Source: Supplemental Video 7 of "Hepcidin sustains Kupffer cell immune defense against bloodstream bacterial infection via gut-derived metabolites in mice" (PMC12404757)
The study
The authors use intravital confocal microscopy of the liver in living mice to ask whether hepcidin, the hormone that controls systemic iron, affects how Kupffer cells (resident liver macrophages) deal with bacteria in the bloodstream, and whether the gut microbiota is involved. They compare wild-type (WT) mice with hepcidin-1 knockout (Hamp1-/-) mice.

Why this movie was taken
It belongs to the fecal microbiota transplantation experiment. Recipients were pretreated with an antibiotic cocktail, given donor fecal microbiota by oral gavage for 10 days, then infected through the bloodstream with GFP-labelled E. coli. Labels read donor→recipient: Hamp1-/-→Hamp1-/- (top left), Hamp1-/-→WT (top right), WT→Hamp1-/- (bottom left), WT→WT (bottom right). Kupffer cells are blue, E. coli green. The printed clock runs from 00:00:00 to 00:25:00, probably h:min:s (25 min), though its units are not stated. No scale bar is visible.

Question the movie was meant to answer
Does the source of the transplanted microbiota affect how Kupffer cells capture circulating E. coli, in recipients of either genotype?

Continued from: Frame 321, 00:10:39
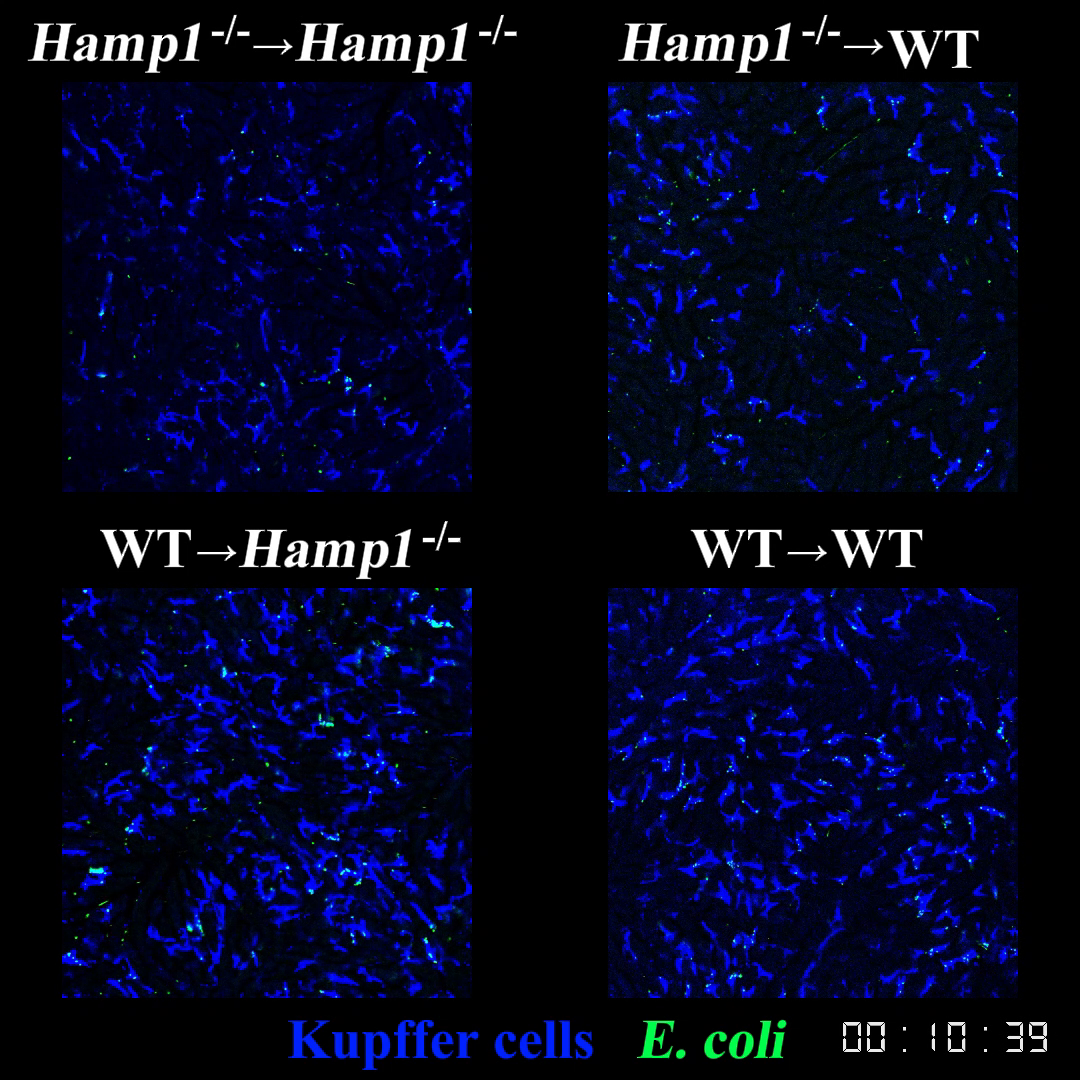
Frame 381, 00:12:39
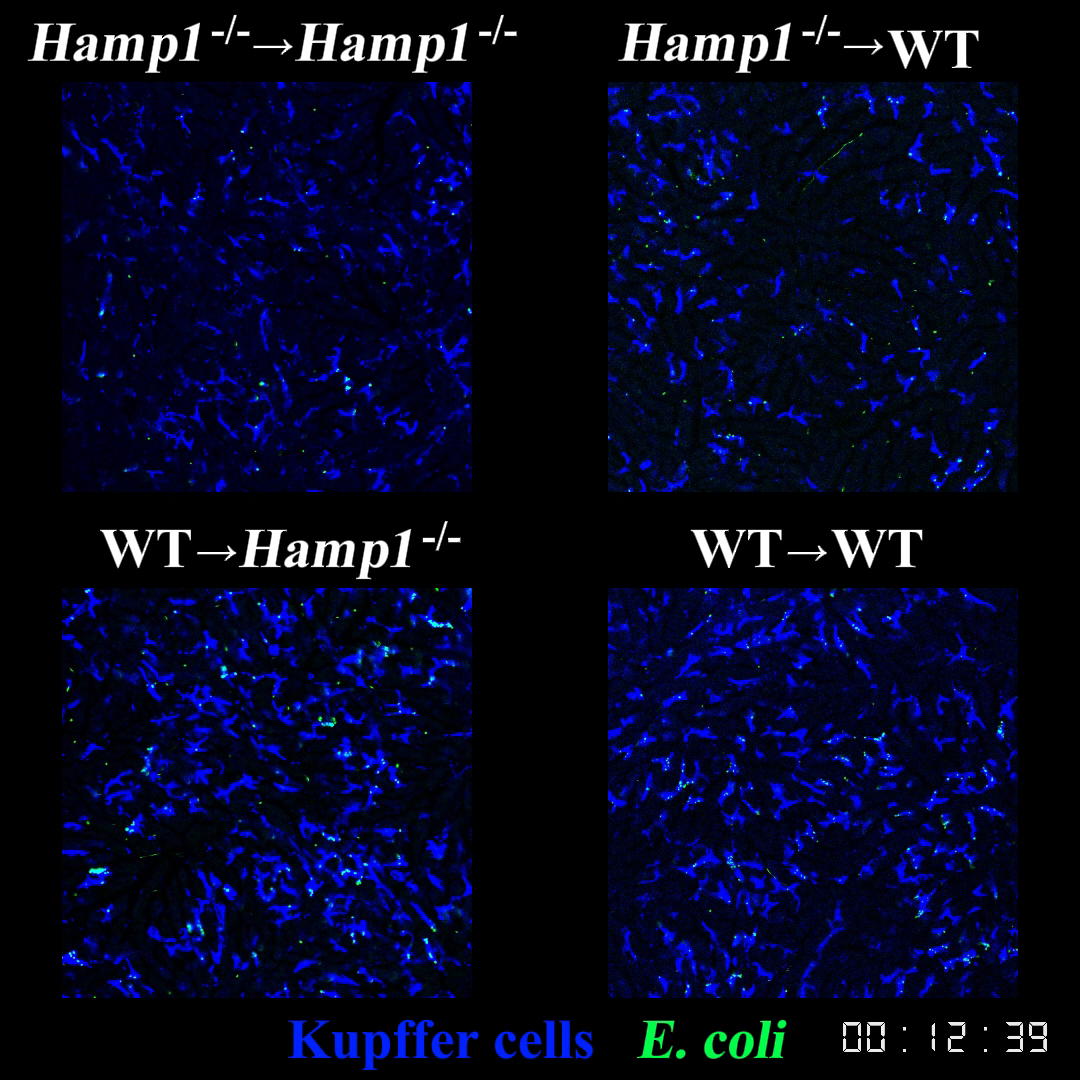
Kupffer cells in WT→*Hamp1*-/- keep catching: bacteria fixed on cells increase by about a fifth in two minutes, mostly as single bacteria on cells scattered through the dense network, while the large clusters stay put. WT→WT gains about a tenth, including a clearer row of bacteria along one cell's body. *Hamp1*-/-→*Hamp1*-/- adds only a few and *Hamp1*-/-→WT hardly changes.

Blood still carries some *E. coli*. In *Hamp1*-/-→WT, a long, bent streak follows nearly the same course through the sparse region as the one at 10:39. Different bacteria have probably used the same sinusoid, an open route with few Kupffer cells beside it. Streaks in the cell-poor area of WT→*Hamp1*-/- are now fewer and fainter, and *Hamp1*-/-→*Hamp1*-/- has lost its central streak and several off-cell spots. Continuing capture in WT→*Hamp1*-/-, with clearance in other organs, probably explains the thinning, although single scans catch passing bacteria by chance.

In WT→*Hamp1*-/-, one cluster beside a Kupffer cell has opened from a patch into a curved row of separable spots. Holding can thus include local rearrangement, perhaps by movement of the holding cell or a small focus shift.

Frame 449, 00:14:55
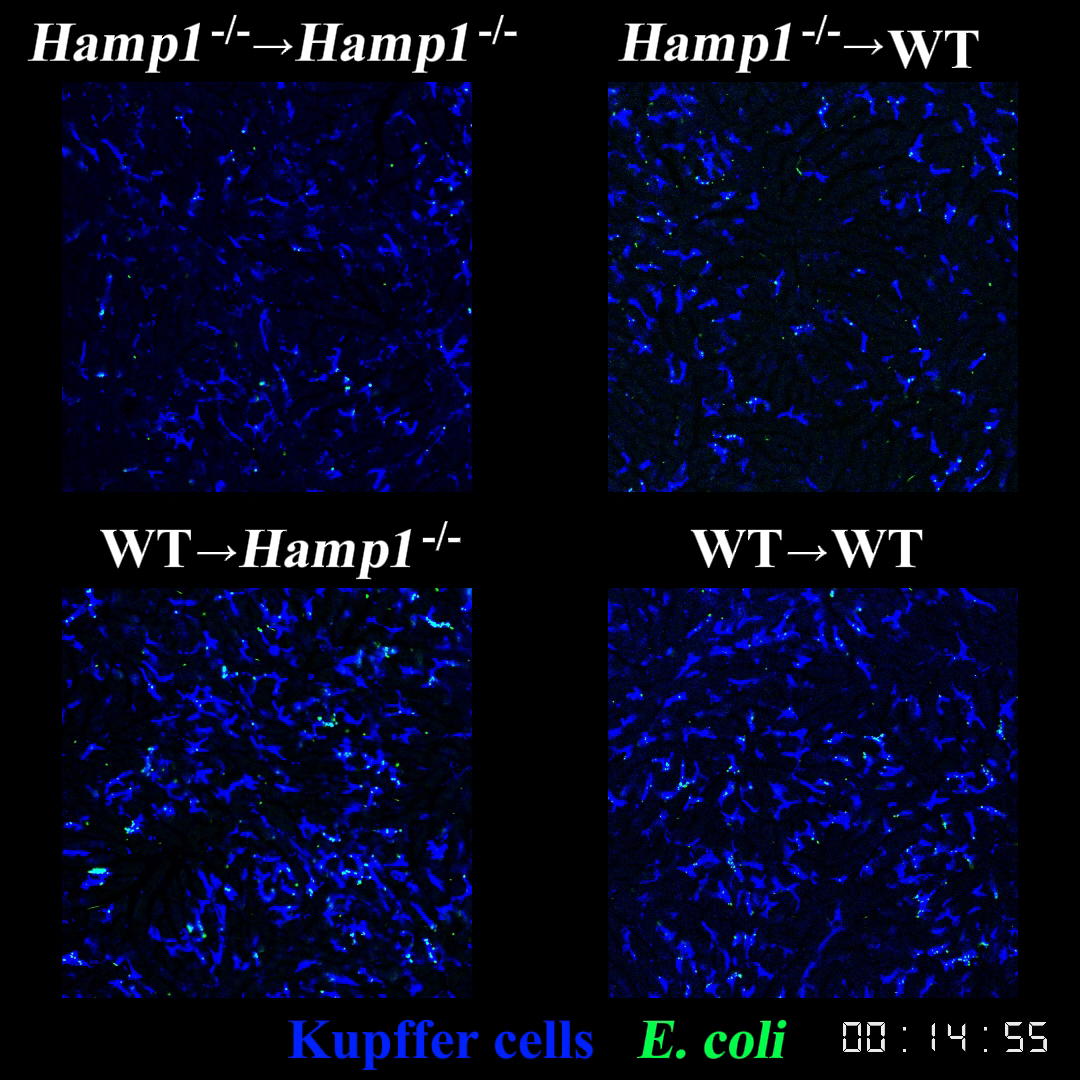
Kupffer cells in WT→*Hamp1*-/- are still filling up: bacteria fixed on cells rise by nearly a quarter in 136 seconds, spread over cells that held few or none before, and very few leave. The gap between this liver and the others is therefore still widening, not simply inherited from the first minutes. WT→WT gains about a tenth in bound signal, mostly on cells already carrying bacteria. Both recipients of *Hamp1*-/- microbiota add a few bacteria to a small load.

The curved row that opened from a patch in WT→*Hamp1*-/- also remains and gains new spots at one end, which makes a passing focus shift less likely and shows one site going on collecting.

Some *E. coli* still circulate. In *Hamp1*-/-→WT, the long streak has gone, but short ones appear near its former course and elsewhere, so its sparse region still carries bacteria past few traps. WT→WT again shows few loose bacteria. In *Hamp1*-/-→*Hamp1*-/-, several off-cell bacteria have not moved, so some are held firmly, probably by endothelium or by Kupffer cells too dim to see.

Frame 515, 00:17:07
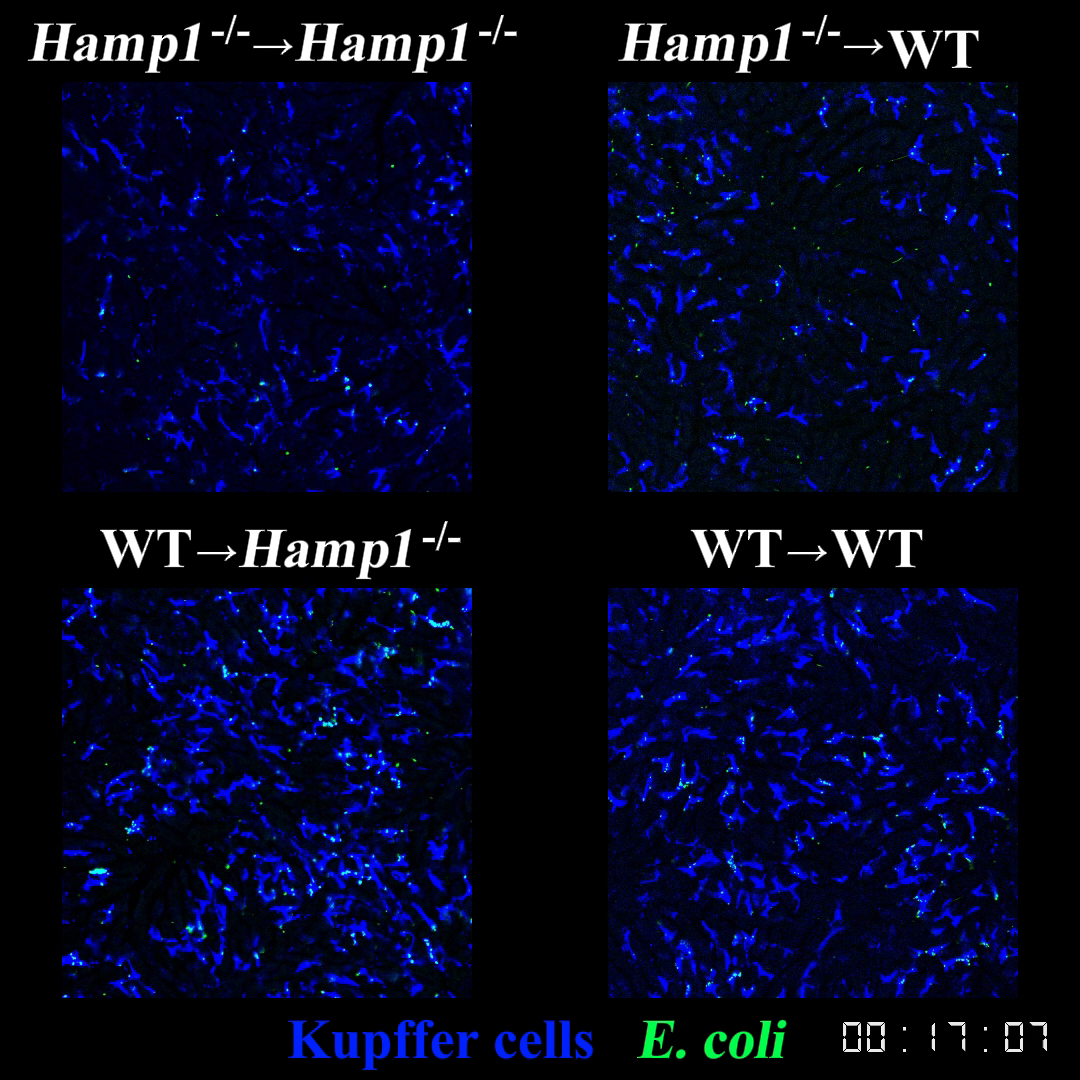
Kupffer cells in WT→*Hamp1*-/- add about a fifth more fixed bacteria in 132 seconds and lose almost none, while loose bacteria between its cells fall by about half. Bacteria passing into the bound pool would produce both changes, although clearance elsewhere could share in the fall. WT→WT gains about a tenth on a partly renewed catch. *Hamp1*-/-→*Hamp1*-/- adds a few bacteria, and *Hamp1*-/-→WT does not gain.

Some *E. coli* remain free in blood. In *Hamp1*-/-→WT, the earlier short streaks have gone, and new dots and streaks, including a long, thin one, now lie in and around the sparse region. Brief streaks also cross the WT→WT field between Kupffer cells and vanish, so bacteria still arrive there, at a lower density. Some pass even this dense network, so sparse traps are not the only reason for escape; binding may simply succeed on a small share of passes. Full binding sites are a weaker explanation, because the heavily loaded WT→*Hamp1*-/- network is still catching.

In *Hamp1*-/-→*Hamp1*-/-, several off-cell bacteria remain fixed, so low Kupffer cell loading there does not mean that every uncaptured bacterium is circulating.

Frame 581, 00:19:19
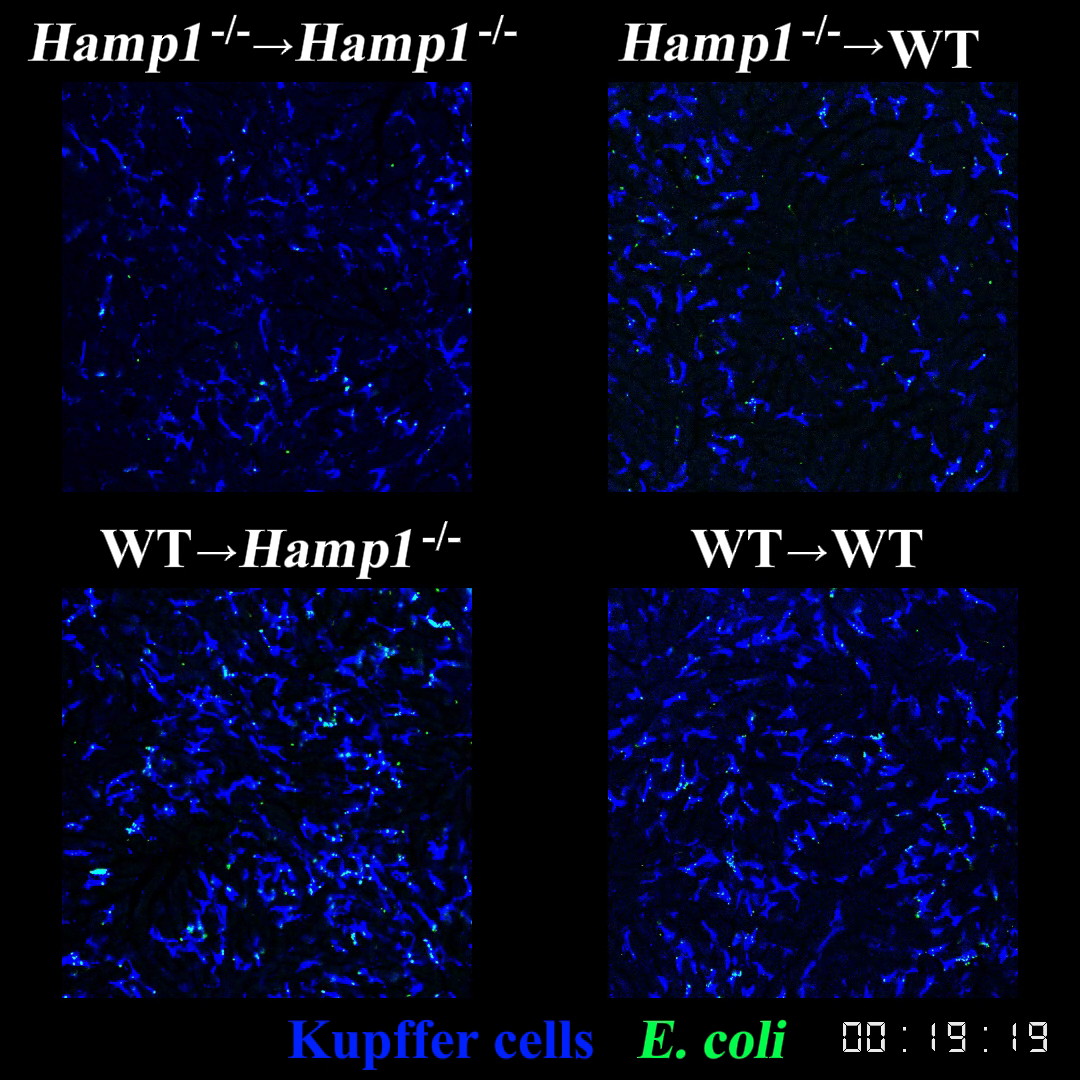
Only WT→*Hamp1*-/- still gains: its Kupffer cells add about a tenth more fixed bacteria in 132 seconds, with hardly any loss. The other three livers have levelled off. In *Hamp1*-/-→*Hamp1*-/- the loaded cells simply hold, with almost no loose bacteria left to bind. In WT→WT and *Hamp1*-/-→WT a few bacteria leave or shift and a few arrive, so a level total hides some exchange. The large clusters and the curved row in WT→*Hamp1*-/- hold their places, so retention without recipient hepcidin stays firm.

A few *E. coli* still pass. Brief streaks cross the cell-poor area of WT→*Hamp1*-/- at changing positions and are gone by the end, while *Hamp1*-/-→WT loses its long streak and now shows mostly scattered dots. Those dots could be slower or briefly held bacteria, but a single scan cannot separate these from fast ones caught at another angle.

Several bacteria with no obvious Kupffer cell beneath them also stay fixed in WT→*Hamp1*-/-, including one beside its cell-poor area. Such off-cell holding, probably on endothelium or on Kupffer cells too dim to see, is therefore not peculiar to recipients of *Hamp1*-/- microbiota.

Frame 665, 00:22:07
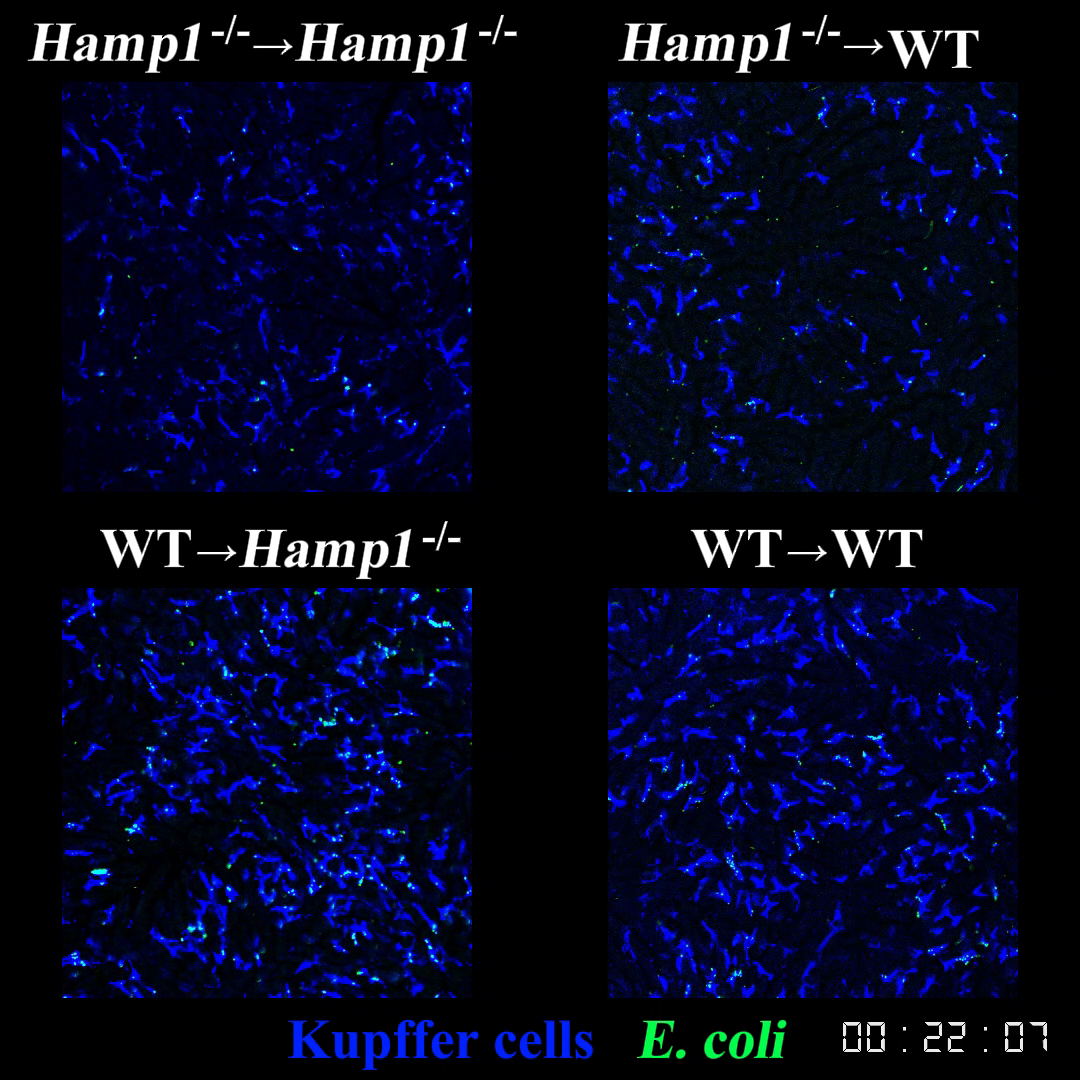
Capture in WT→*Hamp1*-/- is now nearing its end: over 168 seconds bound signal grows by less than a tenth, the number of fixed bacteria barely changes, and only one or two loose bacteria show per scan away from its cells. A nearly spent supply fits this slowdown better than full cells. The other three livers stay level or dip slightly, with a little exchange of bacteria in both WT recipients, and the order of total load seen since 2:39 still stands.

A small circulating fraction of *E. coli* persists. One streak crosses the cell-poor area of WT→*Hamp1*-/- and is gone by the end, and *Hamp1*-/-→WT, which still shows about a dozen loose bacteria per scan, has new short streaks along one side of its sparse region. In *Hamp1*-/-→*Hamp1*-/-, a few off-cell spots have gone while others stay fixed, which again suggests that some bacteria are held only temporarily.

Some Kupffer cells look fainter in *Hamp1*-/-→*Hamp1*-/- and parts of WT→WT, more likely from slight focus drift or label fading than from cells leaving, since their neighbours and most held bacteria have not moved. The small dip in bound signal in *Hamp1*-/-→*Hamp1*-/- may have the same cause.

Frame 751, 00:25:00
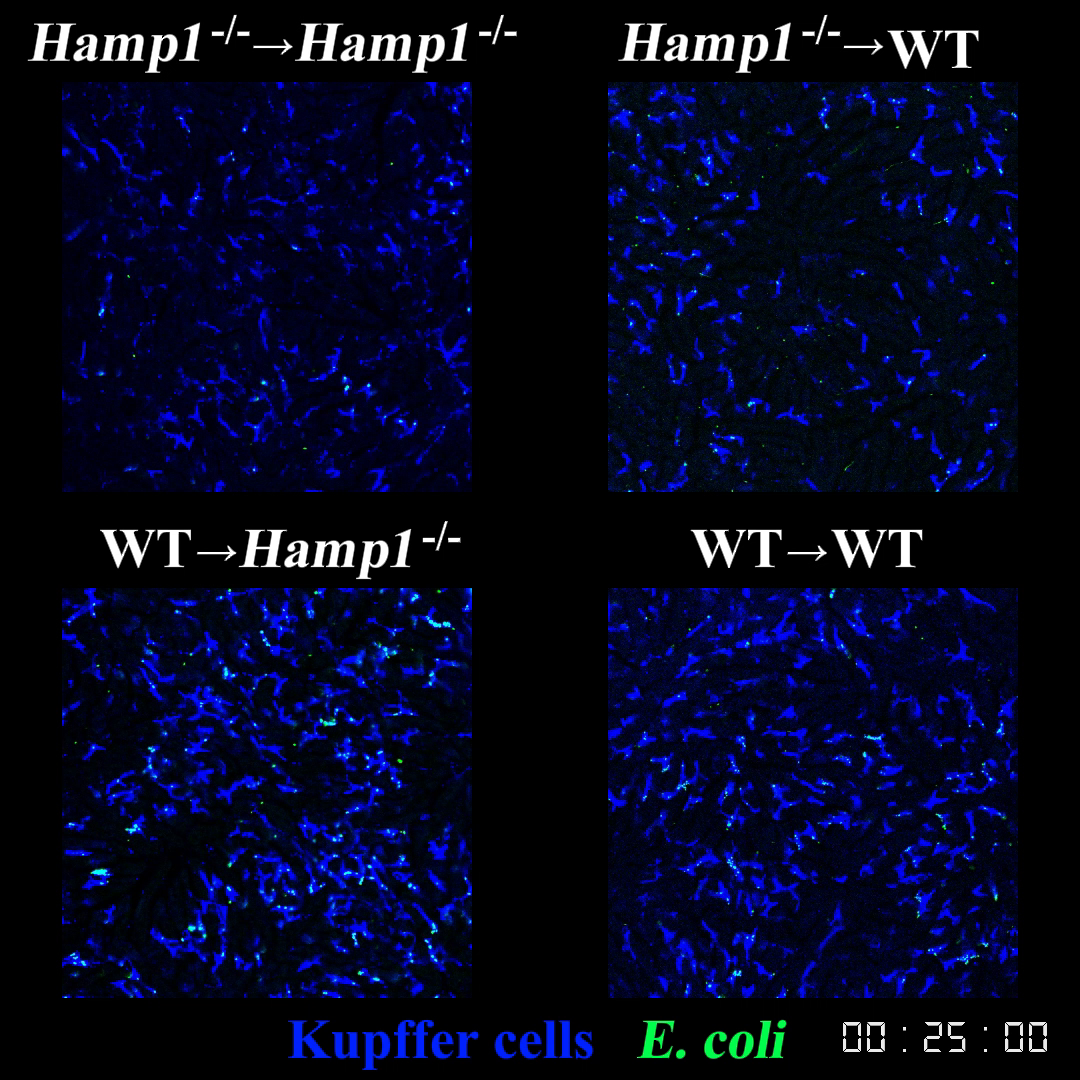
Kupffer cells end the movie level in WT→*Hamp1*-/-, which now holds more than twice its load at 4:48: early heavy clusters plus small loads since added to many other cells. WT→WT keeps many small loads, nearly double its 4:48 signal, with a little exchange continuing. The loaded cells in *Hamp1*-/-→*Hamp1*-/- stay put, slightly dimmer. A few *E. coli* still circulate. One brief streak passes beside the cell-poor area of WT→*Hamp1*-/-, and *Hamp1*-/-→WT swaps its earlier streaks for new ones elsewhere. Off-cell bacteria remain fixed in *Hamp1*-/-→*Hamp1*-/-, while some in WT→*Hamp1*-/- have gone.

Across these four fields, total load follows donor microbiota: it is about eight times higher with WT microbiota in *Hamp1*-/- recipients and twice as high in WT recipients. Gut-derived signals probably condition Kupffer cells before infection. However, Kupffer cell cover follows the donor too. Per unit of Kupffer cell area, WT→*Hamp1*-/- still stands out, with more than twice the load of any other liver, but WT→WT exceeds *Hamp1*-/-→WT by only about a fifth. More traps could therefore explain most of the difference in WT recipients. Separating number from efficiency needs counts per Kupffer cell across many fields and mice.

